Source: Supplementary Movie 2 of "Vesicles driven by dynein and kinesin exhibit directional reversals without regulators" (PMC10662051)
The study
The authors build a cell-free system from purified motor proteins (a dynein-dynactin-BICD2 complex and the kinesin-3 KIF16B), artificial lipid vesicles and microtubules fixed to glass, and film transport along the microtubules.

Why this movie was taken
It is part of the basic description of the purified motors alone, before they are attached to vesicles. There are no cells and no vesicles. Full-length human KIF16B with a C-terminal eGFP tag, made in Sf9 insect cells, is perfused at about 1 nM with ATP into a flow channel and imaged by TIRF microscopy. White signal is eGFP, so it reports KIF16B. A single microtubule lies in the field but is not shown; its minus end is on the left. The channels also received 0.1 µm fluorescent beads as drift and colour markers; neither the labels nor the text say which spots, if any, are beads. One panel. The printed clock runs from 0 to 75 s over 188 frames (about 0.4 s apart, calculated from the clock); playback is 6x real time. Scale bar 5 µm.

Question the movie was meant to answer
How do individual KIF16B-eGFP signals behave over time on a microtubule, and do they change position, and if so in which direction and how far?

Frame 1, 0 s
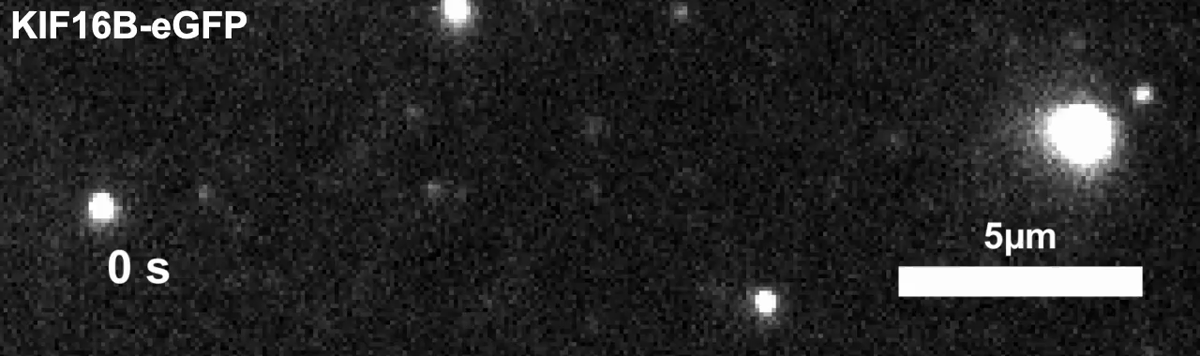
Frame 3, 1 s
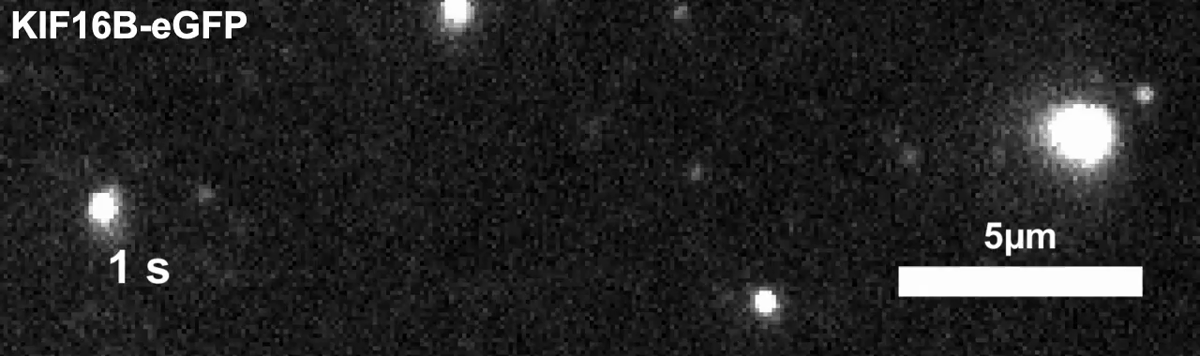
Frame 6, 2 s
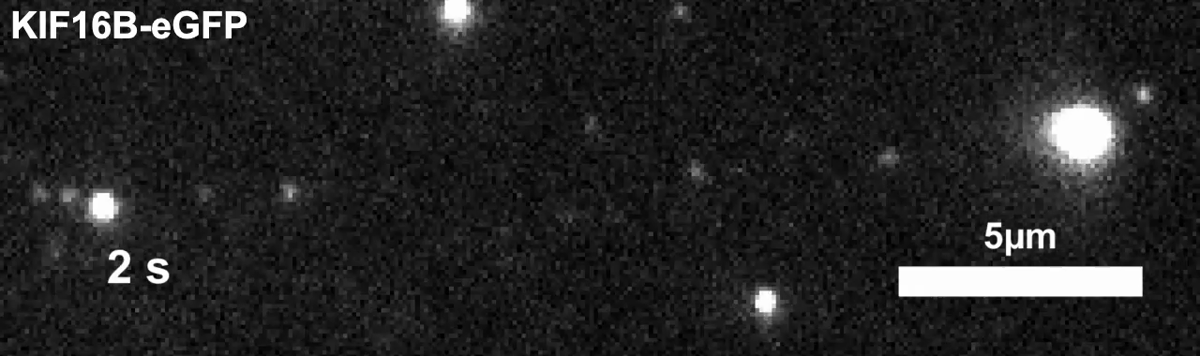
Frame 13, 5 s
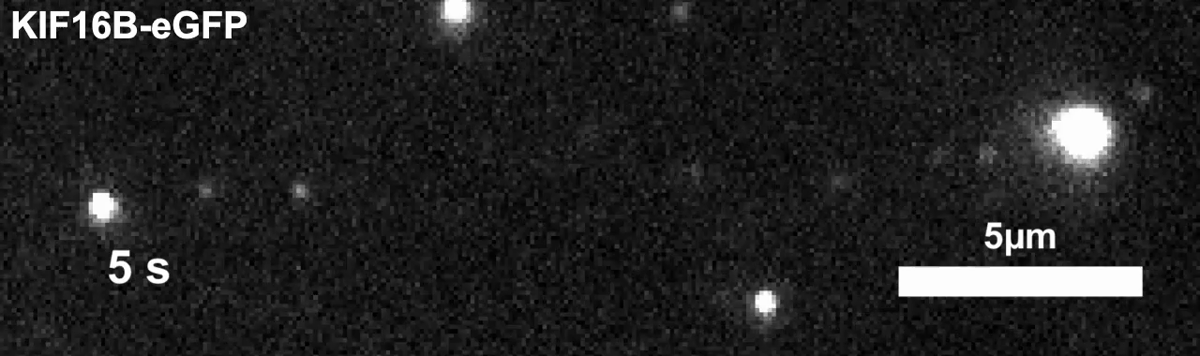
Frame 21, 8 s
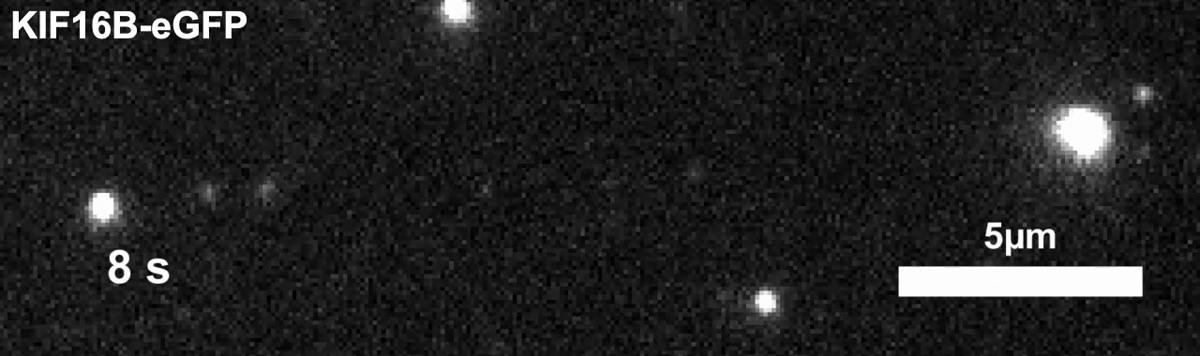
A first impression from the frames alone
Full-length KIF16B walks without cargo, beside molecules that stay parked on the same line. Seen: individual signals advance toward the plus end at about 1 µm/s, some for 4–6 µm, while others on the same line hold position for up to about 10 s. One molecule near the minus end sat for about 4 s, and a walker then started from its site. Known: many kinesin-3 motors are monomeric or autoinhibited without cargo, so long cargo-free runs by the full-length protein are not a given. Inference: the preparation either holds two populations (active dimers and inactive or damaged molecules), or each molecule switches between active and parked states. The parked-to-walking case favours switching, but a walker landing on the same site would look alike.

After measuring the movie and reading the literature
Cargo-free kinesin motors walk beside parked ones
Single KIF16B motors walk toward the plus end at about 1 µm/s without cargo while others sit still on the same microtubule, as the paper already reports; whether one molecule switches between the two is not established here, with only 2 of 21 parked spots seen to be preceded by a walker that stops.

KIF16B is a kinesin-3 that carries early endosomes. The first reader saw the full-length motor walk without cargo beside molecules that stay put, and leaned towards one molecule switching between the two.

The tests that switching needs came out weak. If parked motors resume walking, walkers should start from dwell sites more often than chance. They appear to (5 of 23 dwells against 0.67 expected), but after removing cases where another spot sat just upstream, which could be the real walker, only 2 of 23 remain, and 0 of 21 at a stricter detection threshold. The reader's own event is among those removed: the walker extrapolates to within 3 px of the vanished spot and is about as bright, but another spot appears 0.6 µm upstream in the same frame and the next frame is double-lobed. If walking motors park, dwells should follow walkers: 1 of 21-23 dwells did in three of four settings and 2 of 21 in the fourth (p = 0.067). The clearest of these, on a second filament, shows an isolated spot moving 1.5 µm and then holding for about 3 s. It was first picked by eye. I think it is a real stop, but the cause, motor or lattice obstacle, is untested.

The observation itself is sound. Linking without imposed direction gives 39 plus-directed tracks against 3 minus-directed, and none on a parallel path off the filament. Moving segments have median speeds of 0.94-1.10 µm/s, and secure long runs are 3.0-4.2 µm. There are 21-23 dwells over both filaments, lasting 1-10 s. Reference spots move by at most 35 nm. Parked and walking spots are equally bright, so aggregates are not indicated. Stopping sites do not cluster on the main filament; on the second, two sites recur, weakly.

The paper already reports this. It notes the expected autoinhibition, concludes that a subset of KIF16B dimerizes without cargo, shows the kymograph, speed and run-length distributions (Fig. 1b,c; Supplementary Fig. 1b), and states that about 20% of KIF16B motors do not step, as in Fig. 1b. I found no mention, in the passages read, of a single cargo-free KIF16B switching. Pauses within kinesin-3 runs are known for KIF1A, so even if confirmed this would be a new example of a known behaviour. What is left is one modest question, whether the modelled inactive class is partly reversible, which needs raw data with two-colour motors or bleach-step counts.

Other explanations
A. Two fixed populations, as the authors model (active plus about 20% non-stepping). For: most dwells (19 of 21 or more) are not preceded by a stopping walker; filtered resumption 0 of 21 at the strict threshold. Against: the second-filament walk-to-stop. As the whole story 0.3; as a contributor 0.85.
B. A passing or newly landed walker mimics switching. For: filter result above; walkers arrive at x273 and x915 just before release. Against: reader's event has a position match and similar brightness. For the reader's event 0.45.
C. Local obstacle or lattice defect stops motors. For: second-filament sites x328-331 and x240-243 each used twice (p = 0.04 at 5 px, 0.09 at 8 px; sites chosen after viewing). Against: no clustering on the main filament (15 pairs vs 17.0 expected, p = 0.67). Undecided, 0.35 as a contributor.
D. Autoinhibited dimers or monomers bound passively. Not testable here.
E. Beads, drift, display artefact. Drift at most 35 nm; parked spots are dim, transient and on the line; off-line control empty. 0.02.

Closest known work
PMC10662051 (source, opened): walkers, stationary motors, 20% fraction; nothing left as new except possible switching, which is not established here.
PMC7939386 (opened in passages), nearest for switching: KIF1A-560 speeds with and without pauses (1.56 vs 1.77 µm/s), so pauses in kinesin-3 runs are known; differs in motor and truncation.
PMC9871336 (opened in passages): more KIF1A pausing at low ionic strength; cites Lessard 2019 on tubulin tails and KIF1A pausing (not opened, a lead).
PMC9364601 (opened in passages): KIF16B(1-400), 0.95 µm/s and 9.3 µm runs; full-length kinesin-3 ATPase low, read as autoinhibition. Same speed, truncated motor.
PMC10945585 (opened in passages): full-length KLP-6 diffuses and rarely walks; its abstract says unlocking autoinhibition lets UNC-104 dimerise at nM.
PMC2661964 (opened in passages): full-length KIF1A shows very few motility events without cargo; different motor and result.

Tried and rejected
Resumption from parked: loses support when cases with an upstream spot are excluded. Walk-to-stop enrichment: not significant at 3 of 4 settings, p = 0.067 at the best. Walk-pause-walk at x915 (frames 80-94): second walker approaches at frames 85-87. x136 dwell: faint, beside bead. Pause hot spots on main filament: none (p = 0.67). Walkers displacing parked motors: x696 and x273 vanish as a walker arrives, too few cases to test. Brightness as a sign of aggregates: no difference. Two-step bleaching of x206: not clean.

